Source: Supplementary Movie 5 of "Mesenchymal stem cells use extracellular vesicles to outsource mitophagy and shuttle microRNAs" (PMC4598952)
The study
The authors grow human bone-marrow MSCs in culture, study how these cells handle their mitochondria under oxidative stress, and film them live together with macrophages.

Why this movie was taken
It is one of the live co-culture recordings. Human MSCs were infected with a baculovirus (Organelle Lights) encoding GFP targeted to mitochondria, then plated with mouse macrophages, which were not given the green label. The related figure uses the RAW 264.7 macrophage line; the caption says only "mouse macrophages". Single panel: green fluorescence (MSC mitochondrial GFP) over a grey differential interference contrast image. The green signal was deliberately set very high so that weak GFP can be seen, because GFP dims in acidic surroundings; labelled MSCs may therefore look saturated, without mitochondrial detail. No treatment is stated. Frame interval, total duration and scale are not given for this movie, and no clock or scale bar is visible in the two frames checked.

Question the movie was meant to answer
How do the labelled MSCs and the macrophages behave towards each other, and where is the green label found over time?

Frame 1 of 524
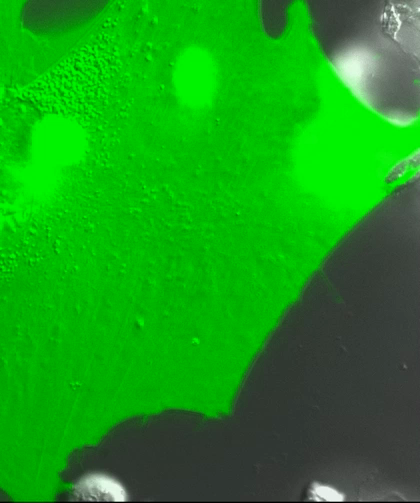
Human MSCs and mouse macrophages share this dish, and the question is whether mitochondrial material passes between them. MSCs are large, contractile stromal cells that spread on stress fibres and focal adhesions; macrophages are small, motile phagocytes that probe surfaces and engulf what they contact. Only the MSCs made the mitochondrial GFP, so a signal inside a macrophage would suggest transfer, by engulfed vesicles or debris, shed membrane or direct bridges. GFP dims in acidic phagolysosomes, so a dark macrophage would not rule out uptake.

At the start, one or more MSCs are thinly spread and under tension: their free margin bows inward between anchored points, and fine straight striations, probably stress fibres, run through the lower sheet. A faint labelled thread, either a retraction fibre or a thin protrusion, reaches onto bare substrate. Granules, perhaps vesicles or lipid droplets, crowd one region. The brightest, blurred oval zones could be thick perinuclear regions, or round cells hovering over the MSC whose bright relief adds to its label; one frame cannot tell. Compact, unlabelled cells, presumably macrophages, lie near the lower margin, one apparently touching it, while a slender granular cell lies against the MSC's narrow arm. Most label is still in the MSCs. Tiny labelled specks near unlabelled cells beyond the upper margin could be shed fragments or earlier uptake.

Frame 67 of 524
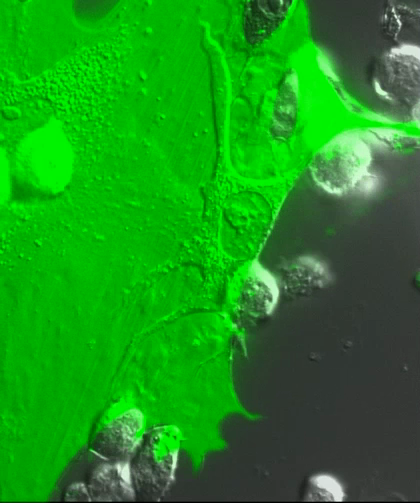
Macrophages have found the MSC and are now working along and over it. Some seem to settle from the medium: blurred bright ovals pass over the sheet and vanish or resolve into rounded cells, their relief adding to the MSC's label, and two macrophages soon land beside its margin. One then stretches along the edge, as expected of actin-driven spreading, while others round up or flatten against it.

The MSC also changes shape. Long ridges grow across its footprint, but they run out from granular cytoplasm around an oval with nucleolus-like bodies and carry the MSC's label, so they are probably edges of an MSC, perhaps one overlapping another, rather than macrophage processes. The side margin draws inward while the lower corner pushes out into pointed tips, probably as adhesions and tension are redistributed.

Labelled patches now sit on macrophages clustered at the lower margin. A small spot also shows in the rounded macrophage at the side margin, which has just emerged from over the sheet. These could be engulfed MSC material or overlapping MSC membrane. Signal over macrophages within the footprint cannot show transfer; label persisting in one that leaves would be stronger evidence.

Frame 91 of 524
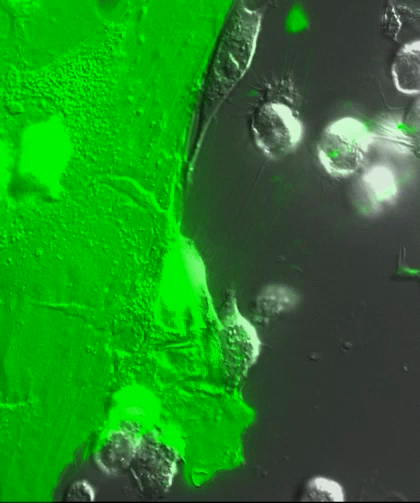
A labelled MSC loses its hold on the substrate and recoils under its own contractile tension. Its margin creeps until its arm gives way, then within a few frames it collapses into a thick mass and folds against the broader MSC sheet. Actomyosin pulling on failing adhesions would explain this; macrophages were pressed against the arm, but whether they loosened it, or light stress did, is unclear. A spindle-shaped, mostly unlabelled body had lain over or under the arm and is swept along with it, so part of the resulting mass may be a macrophage.

The recoil gives a useful test of transfer. A macrophage beside the lost arm had a labelled spot before the collapse and keeps it while standing clear of the MSC, supporting retained MSC material, either internalised or stuck to its surface. The macrophage at the side margin, which earlier lay over the sheet, also shows a few puncta that shift within it, though it still touches the MSC. A neighbour newly exposed on bare substrate looks mostly dark, so contact did not leave obvious label in every macrophage. Labelled remnants also remain on the substrate, where macrophages could scavenge them. Label over the lower cluster spreads, but MSC overlap persists there.

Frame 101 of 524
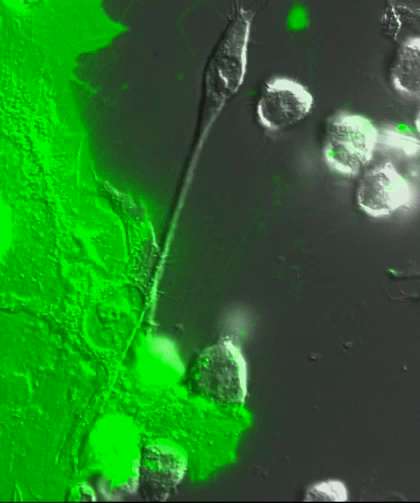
The large MSC sheet now gives way as the arm did: its side margin creeps inward, then snaps back within a couple of frames, leaving pointed corners, a fine thread and labelled specks on bare substrate. A sudden adhesion failure under actomyosin tension fits that slow-then-fast pattern. The slender unlabelled cell had been extending a process along this margin; the process stays straight after the MSC recoils, so it has its own anchorage, though whether it helped detach the MSC is unclear.

An oval with nucleolus-like bodies emerges in the folded MSC as a bright rounded body slides off toward the lower margin, so the mass left by the arm's collapse was at least partly a separate cell, probably a macrophage.

The macrophage on the lower lobe now carries several labelled puncta, suggestive of uptake, but it still touches the MSC. The isolated macrophage keeps its spot while shifting, strengthening retention. Another extends processes over a labelled speck that stays put, showing contact without uptake.

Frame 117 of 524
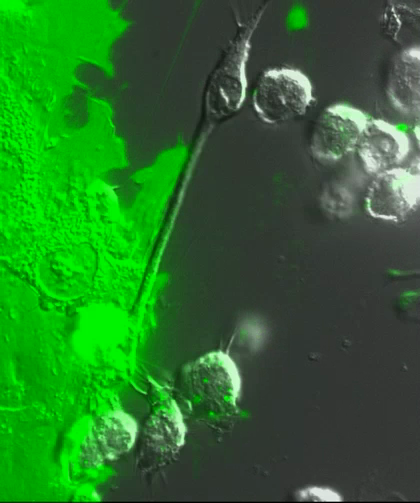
The MSC's lower lobe lets go of the substrate, and this is the cleanest test of transfer so far. The lobe thins quickly to a wedge held at one tip beside a macrophage, then withdraws completely, as expected when the last adhesions yield to actomyosin tension. That macrophage now stands clear of the MSC sheet and keeps several bright puncta, some already visible before the release, so simple overlap no longer explains them. They are probably engulfed MSC fragments, though label at its base may be stuck to its surface or left on the substrate. Its neighbour also carries label but still meets fibres near the MSC.

One saturated round body in the lower cluster resolves into a granular, macrophage-like cell as its label fades, so much of its brightness was probably overlying MSC.

Higher up, the MSC re-spreads: broad protrusions advance, one along the slender cell's process, so the MSC is still able to spread.

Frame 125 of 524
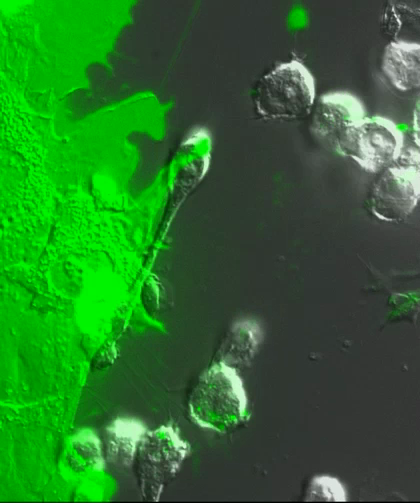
The slender, unlabelled cell lets go at its rear and hauls its body toward the MSC. Its upper process shortens slowly, then, once the last hold is gone, the body slides quickly down the lower process and rounds up at its rear. Its far end becomes a ruffled knob over the MSC margin, so this looks like tail retraction toward a front anchored on or beside the MSC, probably powered by actomyosin.

Label appears where an MSC protrusion had met this cell and ends up over its body, but it remains continuous with an MSC strand. The tip of that strand stays nearly in place while the body slides down to it and beneath or beside it, so this is probably overlap with an anchored MSC protrusion; transfer is not shown.

The macrophages below draw away from the MSC, leaving taut, fine fibres, probably retraction fibres. The neighbour's label moves with it, strengthening the case for retention, though fibres still reach it. The clearest carrier keeps its puncta, now mostly near its base, while another rounded cell joins it. The MSC extends a new sheet higher up.

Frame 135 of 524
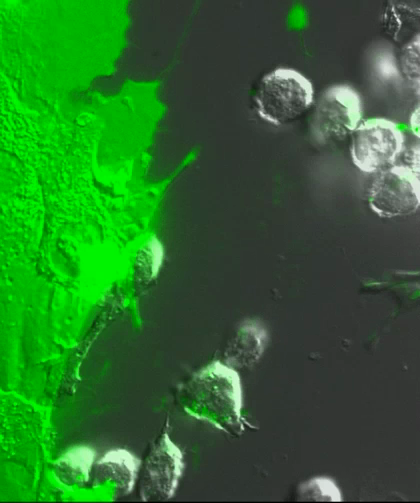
The slender cell completes its move onto the MSC margin, and in doing so shows that the label over it was not transfer. Its front extends farther along the margin while the rounded body slides after it, a front-then-rear cycle probably driven by actin protrusion and myosin contraction. The labelled strand does not follow: its tip stays nearly in place as the body slips out from beside it. It is probably an MSC protrusion with its own substrate anchorage.

The clearest carrier macrophage rounds up, then spreads into an angular shape. Its puncta rearrange within the cell and persist after the visible fibres toward the MSC fade, favouring internalised vesicles over surface debris. The neighbour elongates and its puncta become hard to see; acidification could dim GFP, but so could focus or loss.

The MSC keeps re-spreading higher up, filling notches between protrusions, while its lower margin draws inward.

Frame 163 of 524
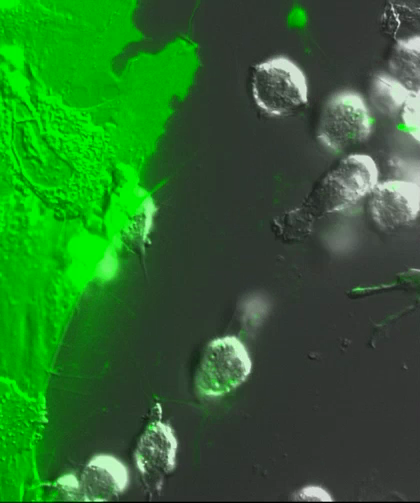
The clearest carrier macrophage walks away from the old MSC attachment site, separating what it carries from what it leaves behind. It rounds up, sends ruffles out ahead and moves off with several puncta, although a fine MSC fibre still runs to near its base. Two labelled specks stay behind on the substrate, then both fade abruptly with no macrophage taking them in. So some basal label was debris, and such debris can lose its signal without visible uptake, but the travelling puncta are probably engulfed MSC material. The neighbour's puncta return to view as it stretches, so their earlier disappearance was probably focus, not loss or acid quenching; its process then reaches a stationary labelled speck.

In the upper cluster, the macrophage that kept a spot when the arm recoiled now carries several puncta and remains clear of the MSC, a second good case of retention, while another spreads a broad process onto bare substrate.

The slender cell withdraws the process that had led it along the MSC margin, rounds up and slides back the other way, a reversal of polarity. Meanwhile the MSC's upper lobe advances and its lower edge tightens into a smooth arc, consistent with protrusion above and contractile tension below.

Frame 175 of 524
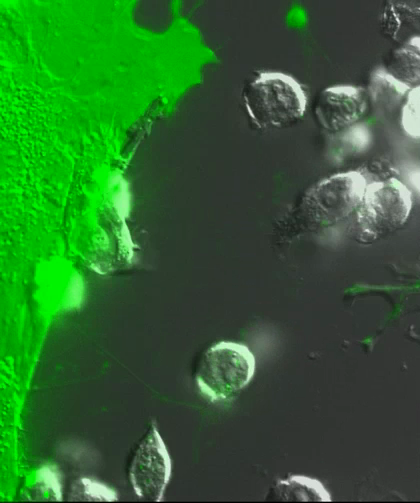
A label-carrying macrophage in the upper cluster probably divides. It still holds puncta well clear of the MSC, becomes oval, and is abruptly replaced by two smaller bodies in contact, one in focus and one blurred but still labelled. No other cell is seen arriving, though without a nuclear marker that remains possible. Nearby, a bright labelled remnant touching another macrophage vanishes in one step without new label in that cell; uptake with dimming, or loss of GFP from the remnant, could explain it.

Along the MSC margin the slender cell rounds up, sends short-lived spikes over bare substrate and withdraws them. Then a mostly unlabelled process lengthens up the margin while a second bulge shifts down and opens a broad front. One cell stretched by competing actin protrusions, or two overlapping macrophages, would fit. Label here still overlaps the MSC, whose upper lobe seals a notch while the margin below recedes and its lower edge pulls straight.

The clearest carrier rounds up and stays put with fewer distinct puncta, from focus or quenching; the fine MSC fibre still ends near its base. The neighbour becomes spindle-shaped, ends its contact with the labelled speck and keeps scattered puncta, which strengthens retention there.

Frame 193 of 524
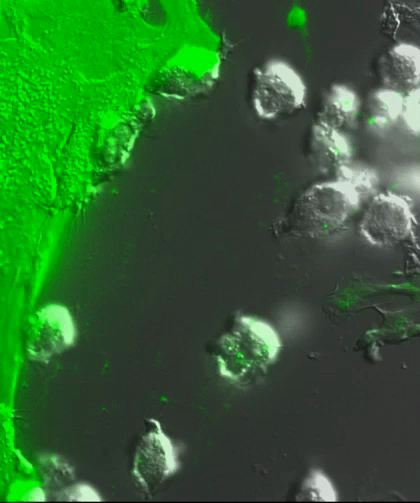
Two macrophages, not one, are working the MSC margin, and they now crawl apart. One rounds up, slides along the margin and tucks under or against the MSC's upper tip, sending spikes past it; the other stays behind as a flat, ruffled cell that spreads down the edge and then pulls back up. Actin protrusion with myosin-driven body movement would explain both, and the MSC edge probably serves as an adhesive track. The travelling cell looks mostly unlabelled when it bulges clear, so most label over it was overlapping MSC.

The clearest carrier macrophage ruffles and shifts farther off as the MSC's fibre fades from view. Its puncta travel with it and become numerous again, favouring internalised material and making focus likelier than acid quenching for their earlier loss. In the upper cluster, the two presumed daughters stay in contact and change shape, and both show labelled spots clear of the MSC, as expected if division shares engulfed cargo.

Lower down, a saturated round body resolves into a granular macrophage at the MSC edge; its remaining label cannot yet be assigned.

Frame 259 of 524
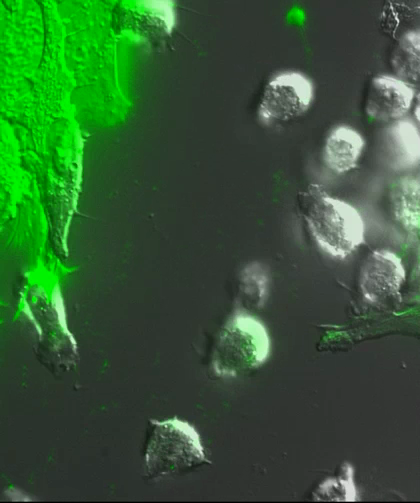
The MSC loses ground, its sheet covering about a third less of the view by the end. As the lower arm withdraws, probably under actomyosin tension, it pushes a thin, probably actin-driven sheet down to the macrophage at its edge, but this local protrusion does not make up for the retreat. The sheet spreads over or under that macrophage, then narrows to a strand with pointed tips. The macrophage elongates out beyond it with a mostly unlabelled front, so most label on its body was probably overlapping MSC; a few puncta remain unassigned. Higher up, one macrophage stays with the receding upper margin while the other stretches into a spindle along the MSC edge, supporting the pair interpretation.

The upper cluster now separates debris from cargo. One bright speck stays fixed as macrophages shift around it, so some label I noted there lies on the substrate. Another rounded macrophage there looks diffusely labelled, but labelled MSC strands lie beside it, so the source is uncertain. The clearest carrier stays put and clear of the MSC, its puncta blurring and returning, while the neighbour rounds up, ruffles and spreads with its puncta. Both favour retained material, but neither proves that it is intact mitochondria.

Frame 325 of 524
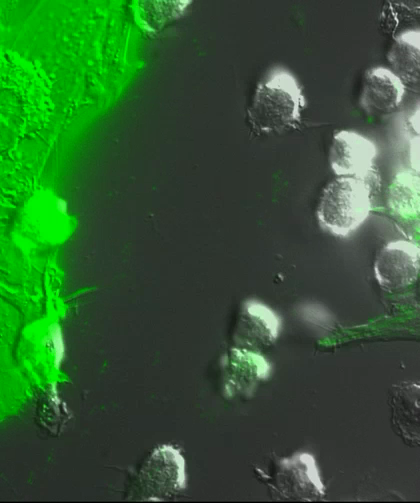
The clearest carrier macrophage probably divides. It holds bright puncta while standing clear of the MSC, rounds up smoothly, and within a few frames is replaced by two smaller, touching macrophages that bleb where they meet, as cells often do around cytokinesis. Arrival of another cell is possible, but the blurred cell already nearby is still present as a third. Both show some labelled puncta and the lower shows more, so if this was division, its cargo was shared.

The MSC stops retreating and re-covers its margin. Its upper sheet retracts a lobe, then refills to a straight, taut edge. A gap opens beside the lower macrophage, which is held by a long, thin tail, then closes as labelled MSC sheet arrives from the side. The macrophage's ruffled front stays largely unlabelled, so its label is still mostly overlap. A saturated rounded body along the margin may be another covered macrophage.

Labelled MSC fibres now reach the diffusely labelled macrophage in the upper cluster, so its label may be overlap. A free labelled globule dims abruptly in place with no visible macrophage contact and leaves a faint relief behind, so it probably lost its GFP, perhaps by rupture, rather than being engulfed.

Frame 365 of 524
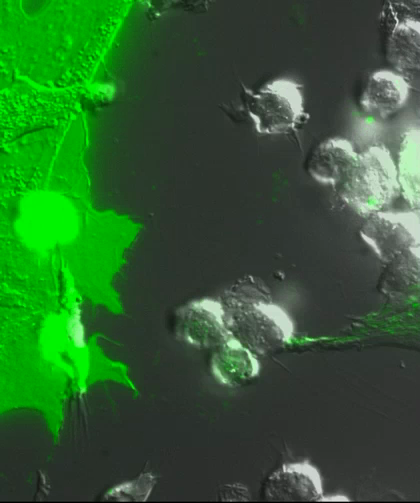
The MSC switches from refilling its edge to advancing over bare substrate. Narrow labelled spikes emerge beside two saturated round bodies and lengthen. The space along the upper spike then fills into a broad sheet with pointed corners, while the lower one widens less. Actin-driven protrusion with adhesions at the tips probably explains this. The macrophage at the lower edge first stretches out, then pulls its ruffled front back, leaving parallel retraction fibres.

Both presumed daughters carry puncta as they stay close together, well clear of the advancing sheet. This fits division of a macrophage with internalised cargo, shared between the two. An unlabelled macrophage crawls in past the tip of a labelled MSC process and flattens against the pair. The tip then lies farther out, against that macrophage, so it either extended or was tugged. The newcomer gains no obvious label, so contact this brief does not visibly transfer material.

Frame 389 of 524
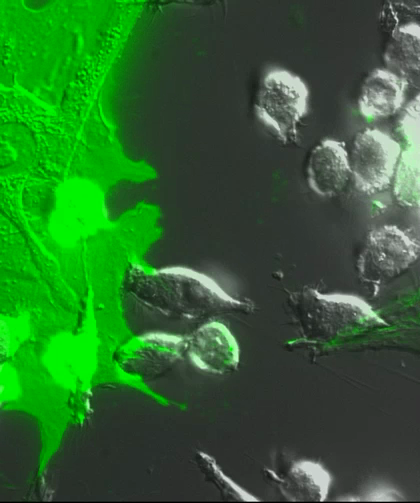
The gap between MSC and macrophages closes from both sides. The MSC fuses its two advancing lobes into one sheet and extends a pointed lower process, while a thin filament at its upper tip comes and goes. The unlabelled newcomer swings a ruffled front toward the MSC, contacts its edge and becomes a spindle with a tapered rear, as expected of actin protrusion followed by myosin-driven body contraction. Chemical attraction is possible, but the MSC's own advance also promotes contact.

One puncta-bearing presumed daughter flattens and reaches the MSC too. The strong label now over its front adjoins the MSC sheet, so it is probably overlap, and this cell no longer offers a clean test. Its rounder sister keeps puncta while still clear of the sheet, continuing to support retention.

The other MSC process barely moves its tip when the newcomer leaves, favouring its own anchorage over sustained tugging. Another macrophage crawls down from the upper cluster and spreads along it, without clear label gain beyond overlap.

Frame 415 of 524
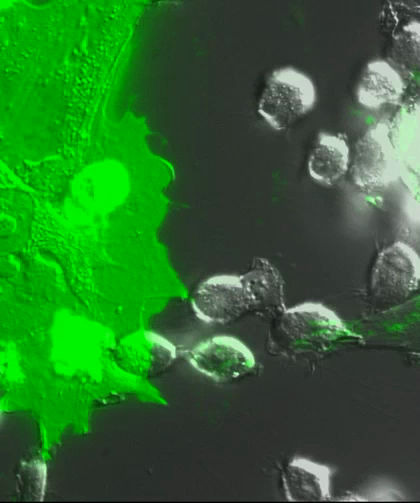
The MSC seals another gap in its advancing edge, higher up than the one already closed. A new lobe meets the sheet beyond the notch, briefly enclosing a hole that shrinks and disappears, probably as thin actin-driven lamellae converge. The lower process loses its fine tip and broadens.

The unlabelled newcomer now gives a clean negative test. Its ruffled front meets the MSC, then its tapered rear retracts and it rounds up. MSC label spreads over part of it as new ruffles form on its far side. It then leaves quickly, polarity reversed, without obvious label; only the MSC tip still points to its rear. Close contact and apparent overlap did not visibly transfer material, though acid-quenched GFP could be missed.

The outer presumed daughter keeps its puncta beyond the MSC, supporting retained cargo. A thin strand joins it to its sister as they pull apart, perhaps a retraction fibre or residual division bridge. MSC overlap still obscures the sister's label.

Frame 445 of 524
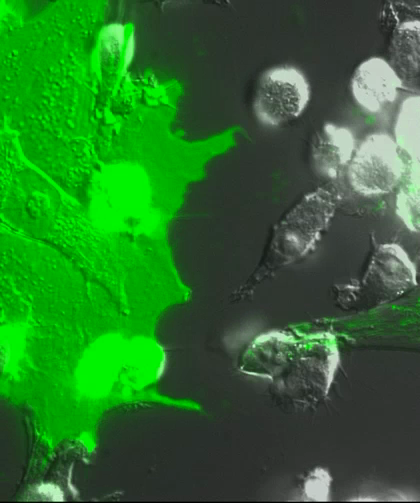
The unlabelled newcomer completes its retreat from the MSC and strengthens the negative test. Its ruffled front turns toward the upper cluster, the body follows and the rear is drawn into a long tail, as when actin protrusion outpaces release of rear adhesions. It gains no obvious label, and the MSC tip barely moves as it leaves. By the end the tail has a ruffled tip, perhaps a second front.

The presumed daughters separate: their strand stretches, then is lost from view. The outer one carries its puncta as it crawls to the macrophage on the other MSC process, favouring retained cargo until overlap there blurs the test. That macrophage shifts sideways, its body mostly unlabelled while the striped label stays with the process, so the stripes were overlap. The inner sister briefly shows a pointed, unlabelled edge, then rounds up within the MSC's saturated signal.

The MSC extends an upper lobe and a slender lower process. A spindle-shaped cell, probably a macrophage, arrives along its upper margin with a ruffled front; its label could be overlap.

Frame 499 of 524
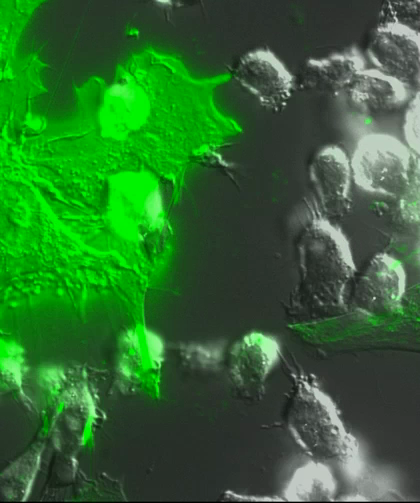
The MSC loses much of its footing again. A bay opens quickly between its upper sheet and advancing lobe, perhaps as overlapping MSCs part or one contracts. Later the lower sheet abruptly withdraws and wrinkles, leaving straight fibres and labelled strips, as expected when actomyosin tension overcomes adhesions. The lobe still extends, and its tip reaches across to a macrophage at the edge of the upper cluster that had barely moved; repeated touches leave no obvious label there.

The recoil uncovers the saturated lower body as separate granular macrophages. One retains a sharply bounded labelled strip continuous with the MSC, so that strip is overlap; its fainter diffuse signal could be glow or uptake. The upper spindle cell moves down with the retreating MSC and rounds up under the lobe's label.

The outer presumed daughter rounds up clear of both MSCs and keeps its label, restoring the retention test, though its puncta become less distinct. Its former neighbour crawls off the other MSC process unlabelled, and the newcomer retracts its tail and crawls to that process, also without obvious label. Contact therefore still does not guarantee visible transfer.

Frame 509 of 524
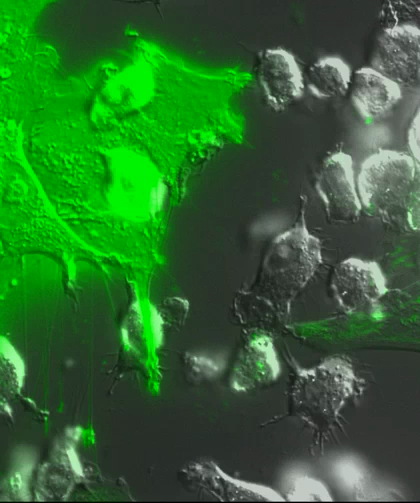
The MSC's lower sheet settles after its recoil. Its wrinkles largely smooth out and its margin tightens into arcs between anchored points, with straight fibres still stretched over the vacated substrate, consistent with contractile tension held by a few adhesions. Higher up, labelled sheet largely refills the recent bay, probably by renewed spreading.

A granular macrophage below separates attached debris from cargo: it stretches, then slides away from a labelled clump that stays put at the end of MSC fibres, so that label was probably an adhesion remnant. Its neighbour spreads and narrows around the persistent MSC strip; a few small puncta in its body could be uptake, but contact continues.

The outer presumed daughter changes from rounded to angular and its puncta sharpen again, making focus likelier than loss and supporting retention. An unlabelled macrophage at the other MSC process sends a broad ruffled front to this cell without visibly gaining label. The striped macrophage beside it moves off mostly unlabelled, again showing overlap.

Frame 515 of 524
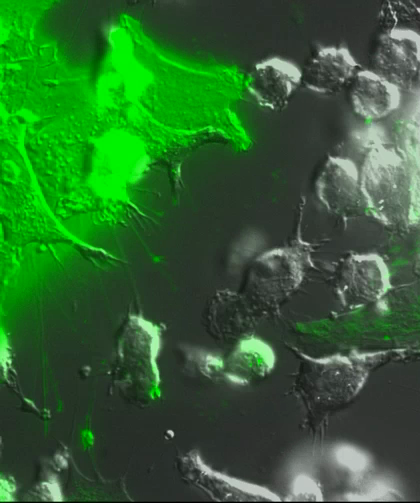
The MSC loses its last broad attachment at the lower macrophage, giving the overlap test that was missing. Its tapered strip still crosses that macrophage at first, then is abruptly gone as the sheet recoils, leaving fine retraction fibres, one ending in a labelled speck. Sudden failure of adhesions under actomyosin tension would explain this. The macrophage stays behind with a mostly unlabelled body, confirming that the strip was MSC overlap. A labelled clump remains where the strip's tip was anchored, so it is probably a torn adhesion remnant, which the macrophage could still engulf. The faint puncta I suggested might be uptake are not convincing now.

The outer presumed daughter rounds up again but keeps puncta well clear of the MSC, so it remains the better evidence for retained cargo. The unlabelled macrophage beside it swings its ruffled front toward the MSC without gaining label, while another extends a long process along the other MSC arm.

Higher up, the MSC lobe draws its lower margin into a taut arc, and its tip meets the nearest macrophage.

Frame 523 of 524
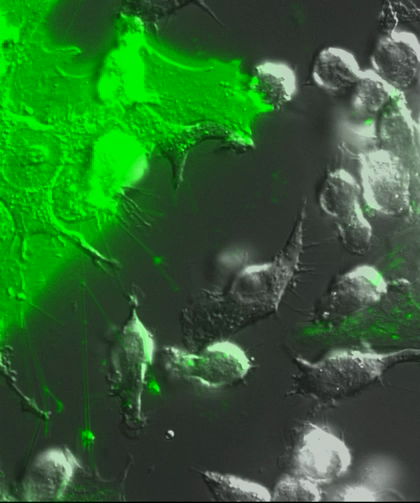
The macrophage left behind by the MSC now pulls away from the torn adhesion remnant without engulfing it. It narrows into a spindle, keeps one tapered tip on the MSC's retraction fibres and pushes a ruffled front the other way, probably by actin protrusion and myosin contraction. The labelled clump stays put beside it. A few faint specks in the cell remain uncertain.

The outer presumed daughter lengthens toward the MSC with its label clear of any MSC sheet, still the best evidence for retained cargo. Its unlabelled neighbour broadens its ruffled front and draws its rear into a taper, gaining no label. The macrophage along the other MSC arm withdraws its downward process, also mostly unlabelled.

The MSC lobe spreads over or under the macrophage at its tip, so label there is probably overlap, while its lower sheet keeps contracting from taut fibres.

Overall, the movie supports selective retention of MSC-derived label by a few macrophages, but cannot show whether it is functional mitochondria or debris being degraded.

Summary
MSCs spread by actin protrusion and pull against their adhesions with actomyosin, while macrophages crawl, probe and can engulf what they meet. Times are frame numbers, because no interval is given; most images are held for two frames. At frame 1 a labelled MSC sheet is broadly spread and under tension. Macrophages reach and flatten along it by frame 67. An MSC arm (by frame 90), the main sheet (by 101) and a lower lobe (by 116) then creep and snap back, leaving fibres and labelled debris. The MSC goes on retreating slowly until about 285, losing more than half of its remaining area in view despite local re-spreading. One macrophage beside the lost lobe keeps labelled puncta and walks off with them (117–193). It probably divides near frame 300, as another label carrier probably did near 175, and both pairs of presumed daughters show puncta. The MSC advances again from about 300 to 455, sealing notches between protrusions, while an unlabelled macrophage touches it and leaves without obvious label. An upper bay opens at 466, and the MSC's lower sheet recoils at 498 and detaches by 512, exposing macrophages whose label was mostly overlap. By 523 an upper lobe still extends over bare substrate.

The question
The movie answers this partly. Macrophages repeatedly approach, touch, follow and leave the MSCs, which spread against or over them and recoil. Most label stays in MSCs; some lies on fibres and substrate debris. A few macrophages keep labelled puncta while clear of the MSC sheet, best seen at frames 90–171, 117–259, 365 and 509–523, so they probably retain MSC-derived material. Contact does not guarantee visible gain (415–445), and much apparent label was overlap (135, 515). I never saw an uptake event from start to finish; a remnant that vanished beside a macrophage (163–165) left no new label in it. Free debris also lost its label abruptly with no macrophage taking it in (152–154, 271–275), so disappearance alone does not show engulfment. The movie cannot identify the route, show whether cargo is intact mitochondria, or exclude acid-dimmed GFP. I saw no clear macrophage-to-MSC transfer, but macrophages carried no label to report it.

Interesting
First, two label-carrying macrophages probably divide (173–186 and 298–305), so cargo may pass to daughters and carriers could outnumber uptake events. Confidence in division is moderate, because an arriving cell is hard to exclude. A nuclear marker in macrophages and counts of puncta per daughter would test it.

Second, MSC edges creep, then fail abruptly (91–117, 499–515), leaving labelled fibres and clumps. In other work, retracting human marrow MSCs left fibres bearing migrasomes, but mitochondria were not found in those (PMC9926842), so the remnants here need not contain mitochondria. They might supply macrophages, although the clump at 523 was not engulfed and others lost their label in place, perhaps by rupture. I am confident of the recoil and the label loss but not of their cause or role; light stress or macrophage contact could contribute. Film MSCs alone at matched and lower light, inhibit myosin, and use separate membrane and acid-stable mitochondrial labels to follow the remnants.

Third, an unlabelled macrophage meets the MSC, forms a front on its far side and leaves (389–445). This resembles contact inhibition of locomotion, in which colliding cells, including unlike ones, repolarise and move apart (PMC4761371), but it is one cell, so confidence is low; random turning is possible. Track many collisions against free-cell turning, with a reporter for Rac or Rho activity in macrophages.

